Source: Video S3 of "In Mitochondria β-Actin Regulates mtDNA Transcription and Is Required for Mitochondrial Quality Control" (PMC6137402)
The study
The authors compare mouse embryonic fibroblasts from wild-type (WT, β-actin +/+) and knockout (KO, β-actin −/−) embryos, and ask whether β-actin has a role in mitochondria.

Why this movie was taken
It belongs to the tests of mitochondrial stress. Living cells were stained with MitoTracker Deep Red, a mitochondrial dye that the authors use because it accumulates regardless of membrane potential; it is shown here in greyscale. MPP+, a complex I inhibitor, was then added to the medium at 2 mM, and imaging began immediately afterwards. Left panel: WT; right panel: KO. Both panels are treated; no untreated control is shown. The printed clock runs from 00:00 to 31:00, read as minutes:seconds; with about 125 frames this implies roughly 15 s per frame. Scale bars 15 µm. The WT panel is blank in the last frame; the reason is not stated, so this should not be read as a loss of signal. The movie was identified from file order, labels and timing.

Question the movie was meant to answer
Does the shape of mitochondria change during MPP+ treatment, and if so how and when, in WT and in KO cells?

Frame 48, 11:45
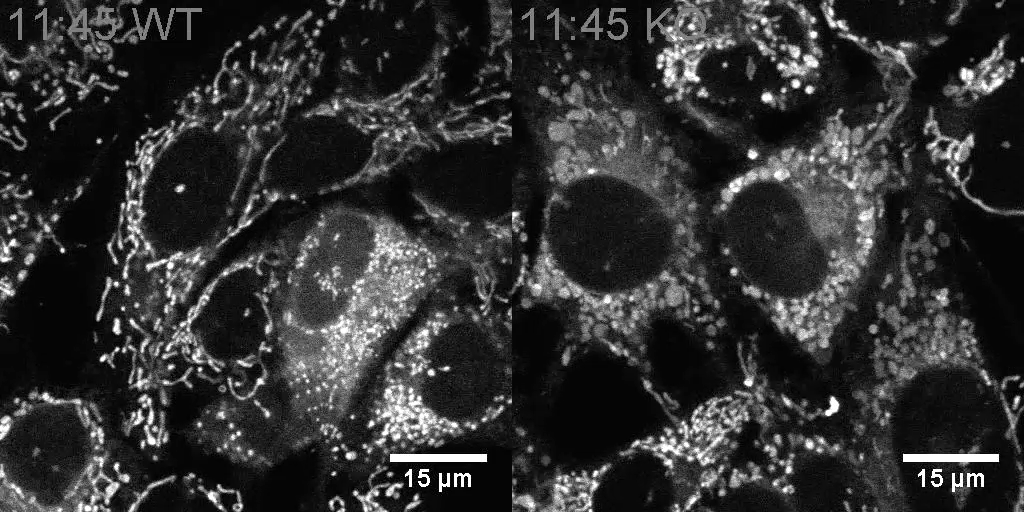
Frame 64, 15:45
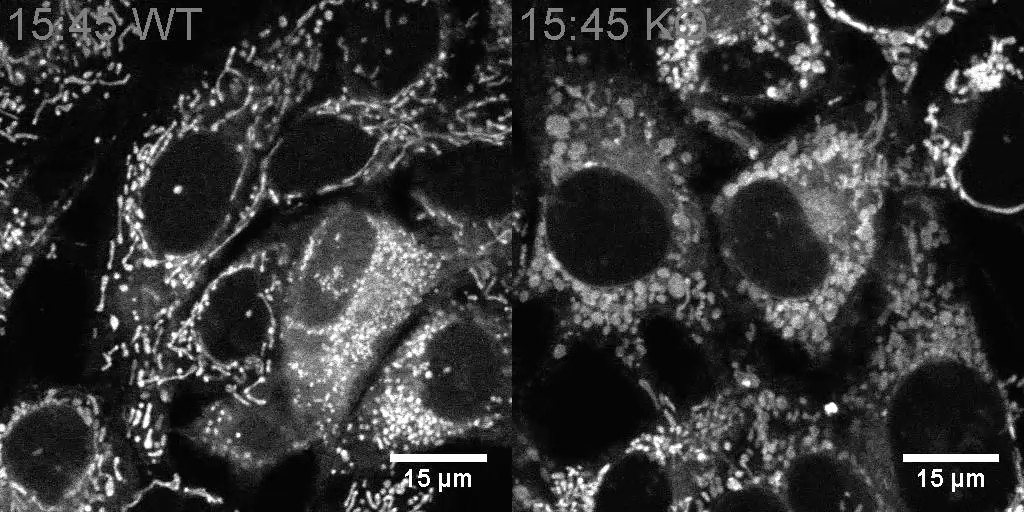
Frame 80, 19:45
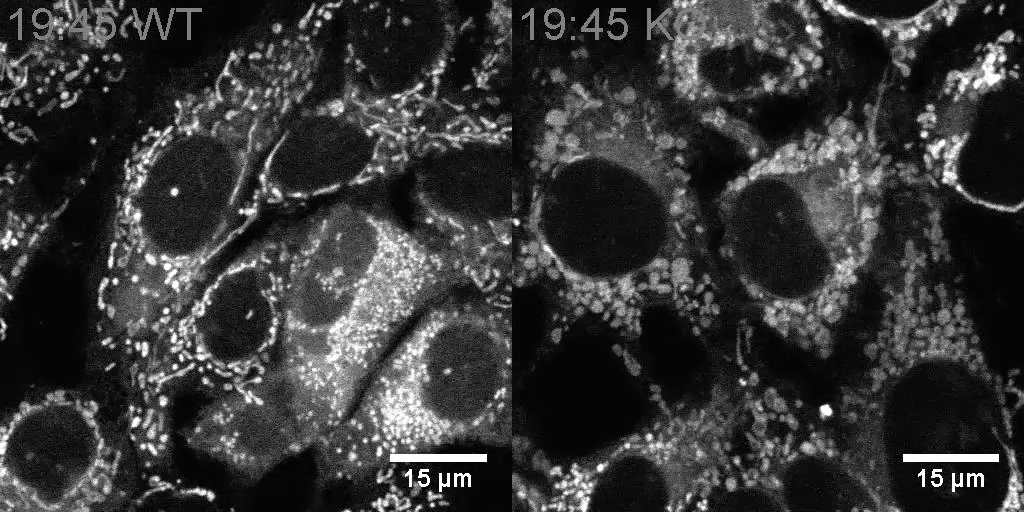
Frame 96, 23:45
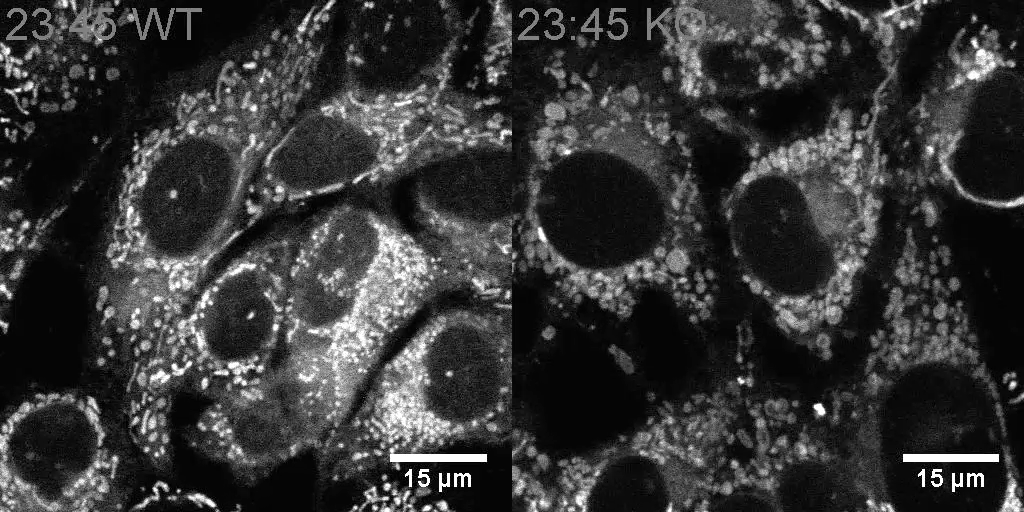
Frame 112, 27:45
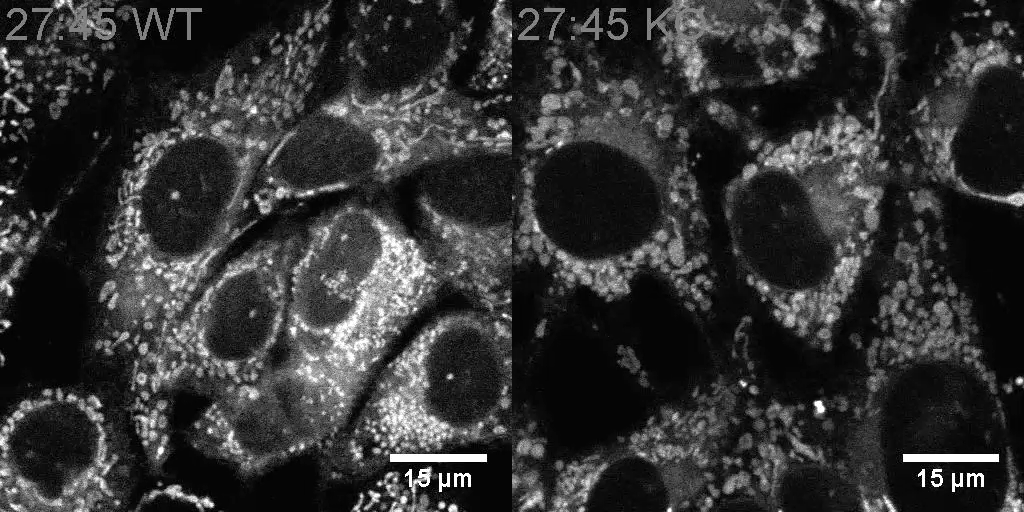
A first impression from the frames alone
Mitochondrial paling advances through one cell, from the far end toward the nucleus. Seen: rods far from the nucleus become pale and round around 15:00-15:45, while those flanking the nucleus stay bright and pale only about five minutes later. Known from other work: loss of potential and permeability transition can spread between mitochondria as waves, usually within seconds to a few minutes. Inference: this slow advance could reflect a spreading signal (calcium, reactive oxygen species), or just a graded sensitivity to MPP+ or ATP supply along the cell. The direction is notable, because elsewhere in the KO field threads in thin processes survive, so distance from the nucleus alone does not predict failure.

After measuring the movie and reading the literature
Mitochondria fade outside-in across one stressed cell
In one drug-treated mouse cell lacking β-actin, mitochondria in the part away from the nucleus lost their dye about four minutes before those around the nucleus, but the movie cannot settle whether this was a travelling front or two separate collapses, nor what caused it.

First, what is missing: no test here separates a travelling signal from grouped failure or from two overlapping cells, and no matched untreated or low-light arm exists. The claim is limited to one cell.

In that narrow KO cell, mitochondria do fade from the far side inward. Rods of the outer bundle are bright at frame 60 and pale by 63-64; those over and beyond the nucleus stay bright and pale at frames 79-88. Brightness steps fall at 63-64 for four bundle stretches and 80-84 for three nuclear ones. Shuffling the order of stretches never matched the observed gain in 300 trials. Nuclear edge and debris sharpness elsewhere in the field are steady, which speaks against focus or bleaching.

The form of the advance is undecided. Comparing models on held-out frames, two groups beat a linear front for brightness and contrast in frames 44-100, and the bundle alone fits one common time. Over frames 30-120, brightness still prefers two groups narrowly, but contrast prefers a front. That is three of four for two groups. Earlier sigmoid and logistic fits also gave graded half-times.

In four other KO cells, five regions in all, contrast shows a weak outer-first tendency in five of five, while brightness agrees in three, is neutral in one and reversed in one. The target cell is the clearest case, not a rule.

Cause is untested. The drug may not be the only stress: in S2, whose legend names no MPP+, two of two KO bundles also pale, without clear order, and the share of KO field losing contrast resembles that of the first 60 treated frames. Light with red dyes is known to deform fibroblast mitochondria. Hoechst appears in Figure S1E, so a second laser may have been on. The dye leaving the organelles is inference: cytosol brightening is gradual and begins before frame 61. Whether paling precedes rounding is likewise open, because the shape measure changes before or with the dimming.

The paper reports shape change, not this order; Figure S1E shows pale KO mitochondria in another cell without comment. Spreading depolarisation is known from heart cells. What is left is a single ordered example. TMRM with a membrane marker, at low light, with and without MPP+, would decide between the readings.

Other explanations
(1) Spreading signal between mitochondria, about 25%. For: ordered along the cell; a front beats a common time in both measures and beats two groups in 1 of 4 comparisons. Against: two groups win 3 of 4, and no front is detectable inside the bundle. A relayed, halting spread remains possible. (2) Bundle and nuclear group belong to two overlapping cells, about 25%. For: three nuclei lie close together, no membrane is labelled, two failure times fit well, and other KO cells fail at different times. Against: at frame 1 threads run unbroken from bundle to nuclear rim, and the grey cytosol looks continuous later. (3) Focus, local tilt or bleaching, about 5%. Against: steady edge and debris, neighbours bright while the bundle pales.

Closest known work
Nearest: PMC2813265 (opened), depolarisation spreading among heart-cell mitochondria after laser flash or antioxidant depletion, with a model. Same: collapse passing through a cell under stress. Differs: measured potential, heart cells. Left as new: only the outer-first order in one MPP+-treated, light-exposed β-actin KO fibroblast. PMC11853634 (opened): red dyes under laser light deform fibroblast mitochondria, mostly at the periphery and, in severe cases, around the nucleus; Drp1 knockdown and pearl-necklace shape rather than dye loss. PMC3150422 (opened): simulations where mitochondrial distribution sets oxidant spread. PMC3587568 (opened): TMRM waves in neurons, 0.7 µm/s, not mitochondrial in the same sense. Abstract only: PMC9146742 (photon stress with TMRM), PMC4352766 (a minority of mitochondria permeabilise).

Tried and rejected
Two sharp bursts as a firm claim (my first version): withdrawn, since contrast over the longer window favours a front and half-times in checks are graded. 'Other KO cells do not show the direction' (first version): withdrawn after; a weak tendency exists in contrast, though nuclear enlargement and drift confound the innermost bins. Paling before rounding: by eye only, shape measure disagrees. Fixed-axis kymograph: confounded by retraction, replaced by puncta. Contrast threshold of 45: half-times in the left bins (frames 113-128) are extrapolated or meaningless. Many window, bin and grid choices were possible in checks and were not corrected for. WT frame-difference rise near frames 82-84 not pursued. Ten literature searches, open papers only.

